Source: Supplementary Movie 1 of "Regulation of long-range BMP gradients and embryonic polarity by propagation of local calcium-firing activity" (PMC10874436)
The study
The authors ask how distant parts of an early chick embryo, about 3 mm across, communicate when the site of the primitive streak (where gastrulation starts) is being set. They cut, graft, treat with drugs and image living embryos, paying attention to the marginal zone, a ring of extraembryonic tissue around the central area pellucida.

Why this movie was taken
Cyclic AMP (cAMP) is one of the small molecules that can pass between cells through gap junctions, so it was imaged as a candidate signal. A living, cultured embryo at pre-primitive-streak stage carries Pink Flamindo, a red fluorescent cAMP indicator (brighter when cAMP rises). According to the methods it was electroporated into the anterior marginal zone and imaged on a Zeiss 880 Airyscan microscope. No drug treatment is mentioned. Single panel, shown in greyscale; the clock is mm:ss, running from 00:00 to 14:57 over 300 frames, so about 3 s apart. No scale bar is visible and the orientation is not stated.

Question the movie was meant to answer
Does the cAMP reporter signal change over time in cells of the embryo at this stage, and if so, where and how?

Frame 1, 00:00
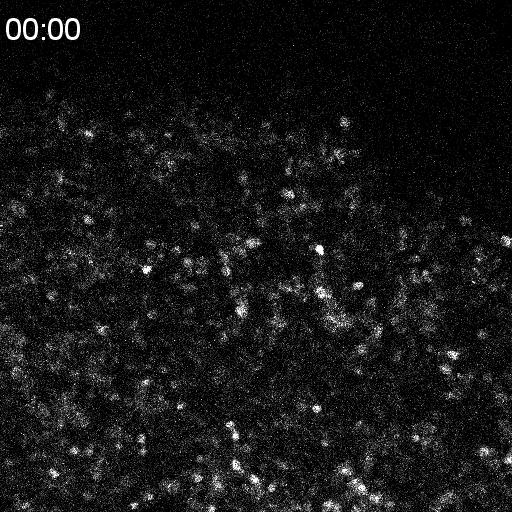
The tissue is the chick embryo's marginal zone, an epithelial ring around the area pellucida, filmed before any primitive streak exists. In other work, its posterior part promotes streak formation, while the rest carries a gradient of BMP4, which can inhibit it [PMC9270967]. How regions millimetres apart coordinate this is the open question. Epithelial cells like these are commonly coupled by gap junctions, whose connexin channels pass small molecules such as cAMP. Adenylyl cyclases make cAMP and phosphodiesterases destroy it, so a cell's level can change within seconds to minutes, fast enough to be caught at one frame every 3 s.

The cells carry Pink Flamindo unevenly: faint, cell-scale patches and a few much brighter, compact spots lie among dimmer gaps, which still glow above the dark area beyond the tissue's irregular limit. That limit may be where transfected tissue ends or leaves the focal plane, or the embryo's own outer edge. The compact spots could be strongly expressing cells, rounded or dying cells, reporter aggregates, or yolk-rich cells that glow by themselves.

Because this indicator reports by intensity alone, a bright cell here may simply hold more sensor, not more cAMP. This frame is therefore only a baseline, with no wave or gradient discernible. The test is whether individual cells brighten and dim over time, alone or together with their neighbours.

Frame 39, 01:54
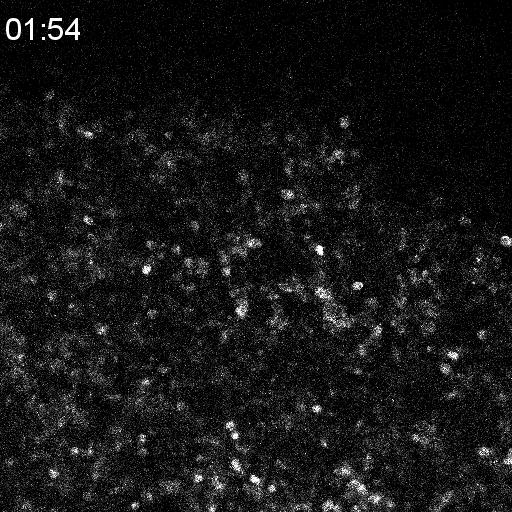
The marginal-zone cells show no coordinated cAMP change over these two minutes: the same cells and compact spots stay in place at their starting brightness, and no wave or patch of brightening passes between neighbours. If cAMP is being made and destroyed here, the two are probably near balance, or the changes are too small to rise above the noise of this dim reporter.

Single frames do mislead. One compact spot in the lower-left tissue looks brighter in the very first frame than in those that follow, but it then holds steady. A difference lasting a single frame is flicker, not a fall in cAMP, which would have to persist.

The tissue hardly moves, which helps: a later rise in the same cells would be hard to blame on cells moving through the field. Steady signal also does not rule out gap-junction exchange, since coupled cells at similar cAMP levels would show no net change.

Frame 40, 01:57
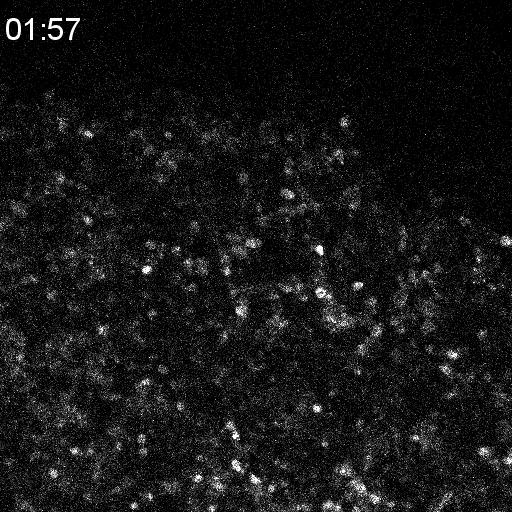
The marginal-zone cells show no cAMP change in these three seconds. The same cells and compact spots keep their places and approximate brightness, including the stacked pairs in the lower tissue. Small differences, such as one spot of a pair looking dimmer or a dim cell looking slightly more distinct, are scattered and not shared by neighbours, so they are most likely photon noise from a weakly fluorescent sensor.

cAMP can diffuse across a single cell within seconds, whereas passing from cell to cell through gap junctions is probably slower. An abrupt, large release could therefore have shown up even in this short step, but a slow rise or a gradual spread would not. The pair of frames mainly shows how much the signal flickers while the cells are quiet: a real cAMP response would have to exceed that flicker and persist over several frames, ideally in adjoining cells.

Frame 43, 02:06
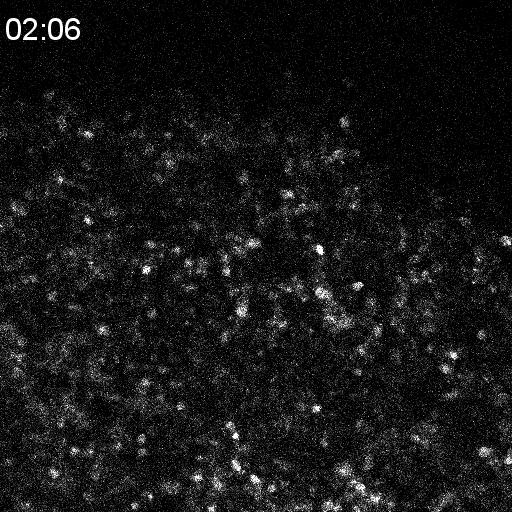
The marginal-zone cells remain quiet over these nine seconds, with no cAMP rise or fall that lasts from one frame to the next or is shared by adjoining cells. The bright cell above the lower-left tissue looks slightly dimmer at the end, and the small cluster near the centre of the labelled tissue varies a little in brightness and texture, but neither change exceeds the flicker already seen.

The same dim patches and compact spots reappear in every frame, so the brightness pattern is a stable property of these cells over this interval, probably set mostly by how much Pink Flamindo each took up and expressed. The longer window makes a brief, strong cAMP pulse in these cells less likely during this interval, though a small pulse, or one in poorly labelled cells, could be missed. It remains too short to test for slow oscillations or gradual spread through the epithelium.

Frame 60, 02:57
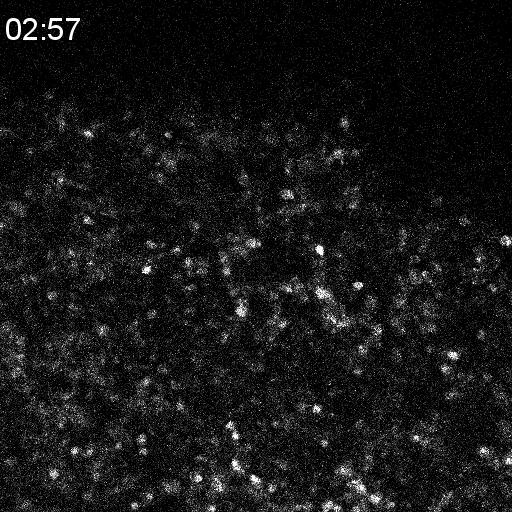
The marginal-zone cells keep a steady cAMP signal for another 51 seconds, with no brightening or dimming that passes from cell to cell. The bright central cells, the chain beside them and the stacked pairs in the lower tissue all keep their places and brightness. The few spots that look weaker or more distinct by the end are isolated and within the flicker.

This interval is probably long enough for a strong local cAMP release to reach adjoining cells through open gap junctions, so its absence argues against such a release among well-labelled cells. It does not show that the junctions are closed.

The tissue's overall signal has fallen by less than 1% since the start, so bleaching is very slow. A cell that dimmed clearly while its neighbours held steady would therefore need another explanation, such as focus or a local fall in cAMP; none has done so yet.

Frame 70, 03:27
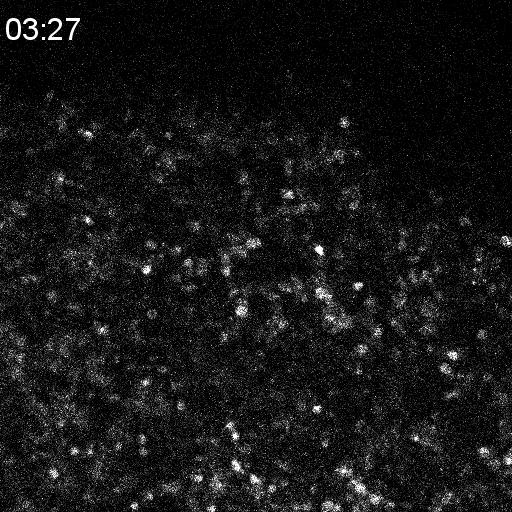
The marginal-zone cells still hold a steady cAMP signal over these 30 seconds. The diffuse, weakly labelled cells in the left-hand tissue vary only within the flicker, and the bright central cells and stacked pairs in the lower tissue persist in place.

Near the right-hand limit of the labelled tissue, a group of tiny bright points can be made out within a soft, patchy glow. They are not new: the brightest have been there since the first frame, and they hold their brightness through this interval, apart from one that was weaker in the previous minute and has partly recovered. They are much smaller than the neighbouring cells, whereas cAMP rising throughout the cytoplasm should brighten a whole cell. They are therefore more likely to be sensor-containing vesicles, aggregates or fragments of a dying cell than a cAMP event.

Adjoining cells do not brighten in turn, so nothing here shows cAMP spreading through gap junctions.

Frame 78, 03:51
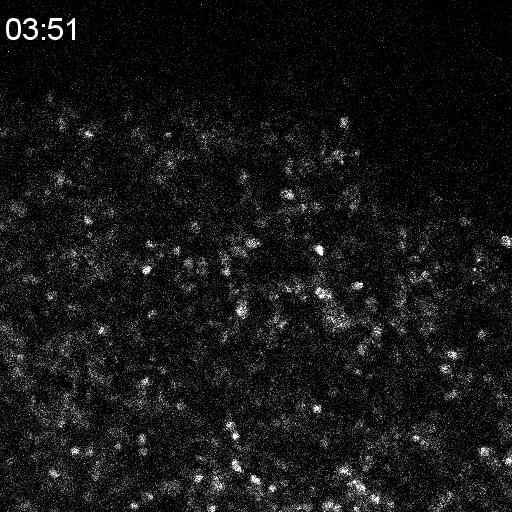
The marginal-zone cells still show no cAMP change that is shared by neighbours or travels through the tissue. The central cluster, the stacked pairs, the small labelled cells around them in the lower-left tissue and the diffuse left-hand patches all persist through these 24 seconds, varying only within the flicker.

Phosphodiesterases can lower cAMP within such a time, so a fall in a single cell would have been possible; none of the well-labelled cells shows one that lasts.

At the right-hand site, the tiny points stay in the same places at much the same brightness, with no brightening of the surrounding cells. This favours small sensor-containing bodies, such as aggregates or cell fragments, over a cAMP rise, which would probably spread through the cytoplasm within seconds.

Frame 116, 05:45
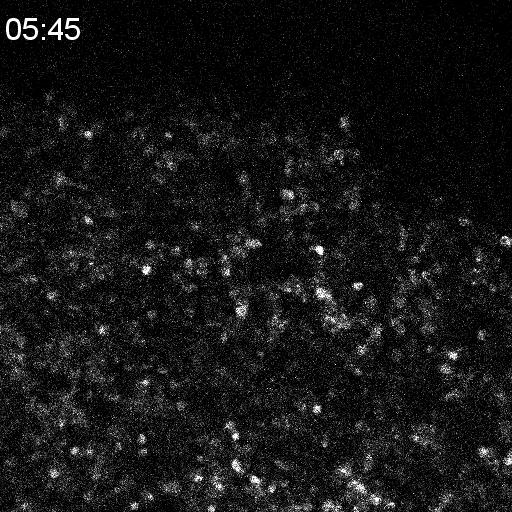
The marginal-zone cells go nearly two more minutes without a cAMP rise or fall that is shared by neighbours or passes through the tissue. The bright central cells, the chain beside them and the stacked pairs in the lower tissue keep their places and approximate brightness.

The signal of the whole tissue, diffuse left-hand cells included, is about 1% lower at the end than at the start of this interval. A loss this slow and this widespread fits gentle bleaching of the sensor or a slight change of focus better than cells lowering their cAMP together, though a small common fall cannot be excluded.

At the right-hand site, the main tiny points stay visible throughout, fixed in place and close to constant once the frame-to-frame flicker is averaged. Bodies held within cells would behave this way; freely drifting ones would not.

Nearly six minutes of steadiness makes large, frequent cAMP pulses unlikely in well-labelled cells; rarer events remain possible.

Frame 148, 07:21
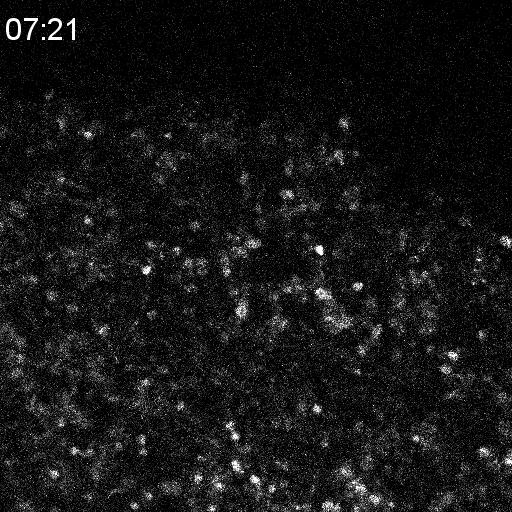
The marginal-zone cells pass another 96 seconds without a cAMP rise or fall that adjoining cells share or that travels through the tissue. The bright central cells, the curved chain beside them and the stacked pairs in the lower tissue all stay in place at similar brightness. The diffuse left-hand cells vary within the flicker, on top of the very slow loss of signal seen across the whole tissue, now about 2% since the start.

At the right-hand site, the brightest tiny points remain in fixed positions with little change. Their permanence fits bodies held within cells, such as vesicles or aggregates, though their nature is still a guess. Because they do not respond together with a cell around them, they say little about cAMP.

Nearly half the recording is now quiet. Any cAMP signalling here is probably steady, too small for this dim sensor, or too infrequent to have appeared yet.

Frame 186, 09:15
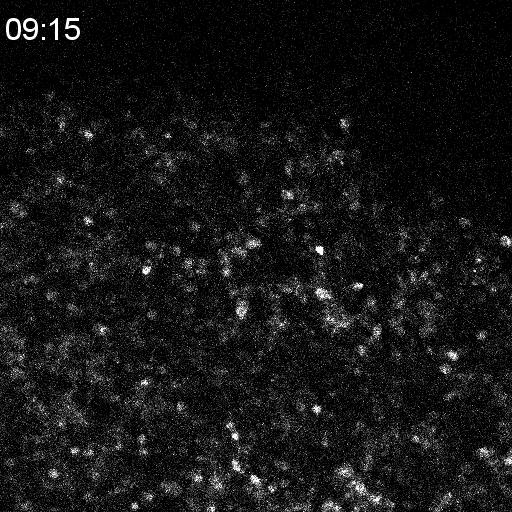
The marginal-zone cells go another 114 seconds without a cAMP rise or fall that neighbours share or that travels through the tissue. The bright central cells, the chain beside them and the stacked pairs in the lower tissue stay in place, as do the tiny points at the right-hand site.

One small labelled cell, a few cell widths from a bright central cell, does change: its signal falls by roughly a fifth from about 07:25 and stays low to 09:15, while the cells around it hold steady. That is too large and too local for bleaching. A fall in cAMP in this one cell could explain it, but so could a change in its shape or depth, and its outline does look more ragged while dim. It shows no sign of passing the change on.

In other work, Pink Flamindo is half-saturated only at about 7 micromolar cAMP and also responds to pH [PMC5544736], so resting cells could shift cAMP modestly with little visible effect. With no stimulus that raises cAMP here, low responsiveness and truly steady cAMP cannot be separated.

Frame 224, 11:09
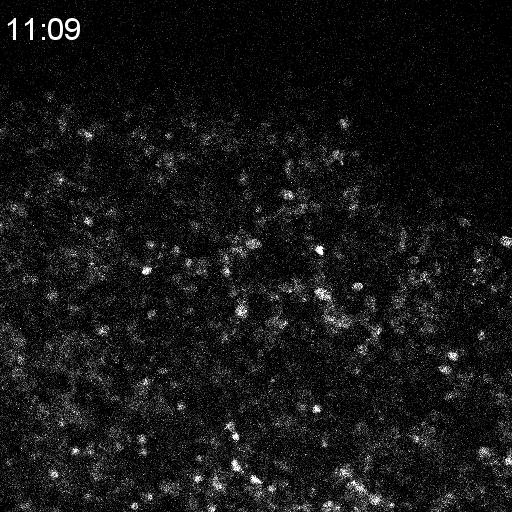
The marginal-zone cells add nearly two more minutes without a cAMP rise or fall that neighbours share or that travels through the tissue. The dim, cell-sized patches in the left-hand tissue vary only within the flicker, on a slow tissue-wide loss of about 1% in this interval.

The one small cell near the central group that had dimmed recovers gradually over these two minutes, almost to its earlier level by 11:09. Recovery rules out bleaching as the cause of its dimming. Slow removal and renewed synthesis of cAMP within that cell would fit, and so would the cell shifting out of the focal plane and back. Its neighbours do not follow, so no exchange through gap junctions is seen. The tiny points at the right-hand site remain.

Eleven minutes of steadiness elsewhere weighs against fast, repeated cAMP pulses large enough for this sensor to detect. It says little about a slow or standing cAMP difference between distant regions: streak positioning takes hours, and uneven sensor expression would hide a fixed gradient.

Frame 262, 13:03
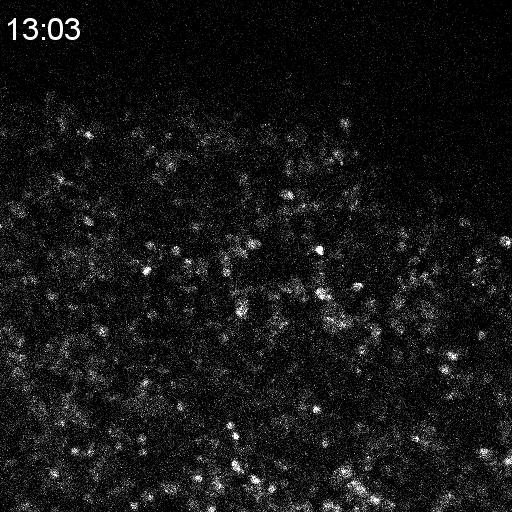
The marginal-zone cells remain quiet for another 114 seconds, with no cAMP rise or fall that neighbours share or that travels through the tissue. The cell-sized patches in the left-hand tissue are about 1% weaker at 13:03 than at 11:09, and so is the rest of the tissue, making about 5% since the start. A loss shared so evenly fits slow bleaching or focus drift better than a cAMP fall. The one small cell near the central group continues to its brightest around 11:50, then dims again, still alone.

The labelled cells also barely shift: over thirteen minutes they drift together by about a tenth of a compact spot's width, and relative to one another by little more. In other work, extensive cell movements begin before the streak appears [PMC7058932], so this stillness does not mark the stage; thirteen minutes in one small field is simply short for such flows. These cells are in the anterior marginal zone, so their quiet does not tell us whether cAMP is equally steady in the posterior part, where the streak normally starts.

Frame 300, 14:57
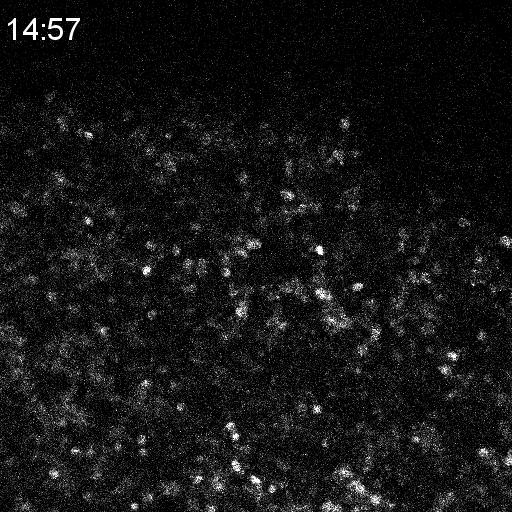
The marginal-zone cells end the recording much as they began it, with no cAMP rise or fall in these last 114 seconds that neighbours share or that travels through the tissue. The dim, cell-sized patches in the left-hand tissue lose about another 1%, part of a slow, even decline across the whole tissue of about 6% in fifteen minutes, most simply bleaching or focus drift. The one small cell near the central group ends somewhat below its earlier level. The tiny points at the right-hand site persist.

Over fifteen minutes, then, the movie gives no evidence that cAMP acts here as a fast, travelling signal. A rise of a fifth lasting a minute, or of a half lasting 15 s, would have stood out in most labelled cells; a rise of a tenth in one cell would usually have been missed. cAMP may be held steady by balanced synthesis and breakdown, or change too little for this dim sensor. Raising cAMP with forskolin, which activates adenylyl cyclases, would test whether the sensor can respond in these cells. Gap junctions could still carry steady cAMP or other messengers, such as calcium or IP3, which this sensor does not report.

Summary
The marginal zone is an epithelial ring that, in other work, helps set where the streak forms. Its cells make cAMP with adenylyl cyclases and destroy it with phosphodiesterases, and cAMP can pass between coupled cells through gap junctions. A burst in one cell could therefore brighten Pink Flamindo there and then in its neighbours.

No such event was visible. From 00:00 to 14:57 the cell-sized patches, the compact spots and a group of tiny points near the right-hand limit kept their places and, with few exceptions, their brightness. The signal of the whole tissue declined evenly by about 6%, most simply through bleaching or focus drift. One small cell near the central group was the clearest exception: it dimmed by roughly a fifth from about 07:25, recovered by about 11:00, peaked near 11:50 and dimmed again, while its neighbours held steady.

The cells probably held cAMP near balance, or changed it too little for this dim sensor. The movie cannot separate these.

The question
The movie answers this partly. At this site, over fifteen minutes, I saw no reporter change that was shared by neighbours or travelling. Apart from the slow common decline, changes in the several hundred labelled spots were close to frame-to-frame noise, and neighbouring spots did not fluctuate together. The one cell that dimmed and recovered could have changed its cAMP, its shape or its depth.

This argues against large cAMP pulses in well-labelled cells: a rise of a fifth for a minute, or a half for 15 s, should have been found in most of them. By contrast, the study's calcium movie of a pre-streak embryo shows individual marginal-zone cells flashing brightly, although its dye and display differ. Small changes of about a tenth in single cells, slow or standing gradients, events elsewhere in the embryo and steady exchange through gap junctions are not excluded. Without a cAMP-raising control, the sensor's responsiveness here is unproven.

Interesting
1. One small cell dims over about a minute and takes about two to recover, alone. It could be a single-cell cAMP cycle, a pH change, to which Pink Flamindo also responds [PMC5544736], or movement in depth. I am confident of the change, not of its cause. A cAMP-insensitive sensor in a second colour, imaged in depth, would test it.

2. Compact spots stay far brighter than the diffuse patches, and the tiny points stay fixed from the first frame. Some may be aggregates, lysosomes or yolk autofluorescence, as early chick cells contain yolk droplets [PMC11785533], so they might not report cAMP at all. I am confident of the contrast, but not of its cause. Unelectroporated embryos, a cAMP-insensitive sensor and forskolin would separate these possibilities.

3. Labelled cells barely shift in fifteen minutes. Extensive movements are known before streak formation [PMC7058932], so this tissue may be locally quiet, or simply too slow to show movement in this time. I am fairly confident of the stillness, less so of its meaning. Tracking membrane-labelled cells for hours, in both anterior and posterior marginal zones, would test it.

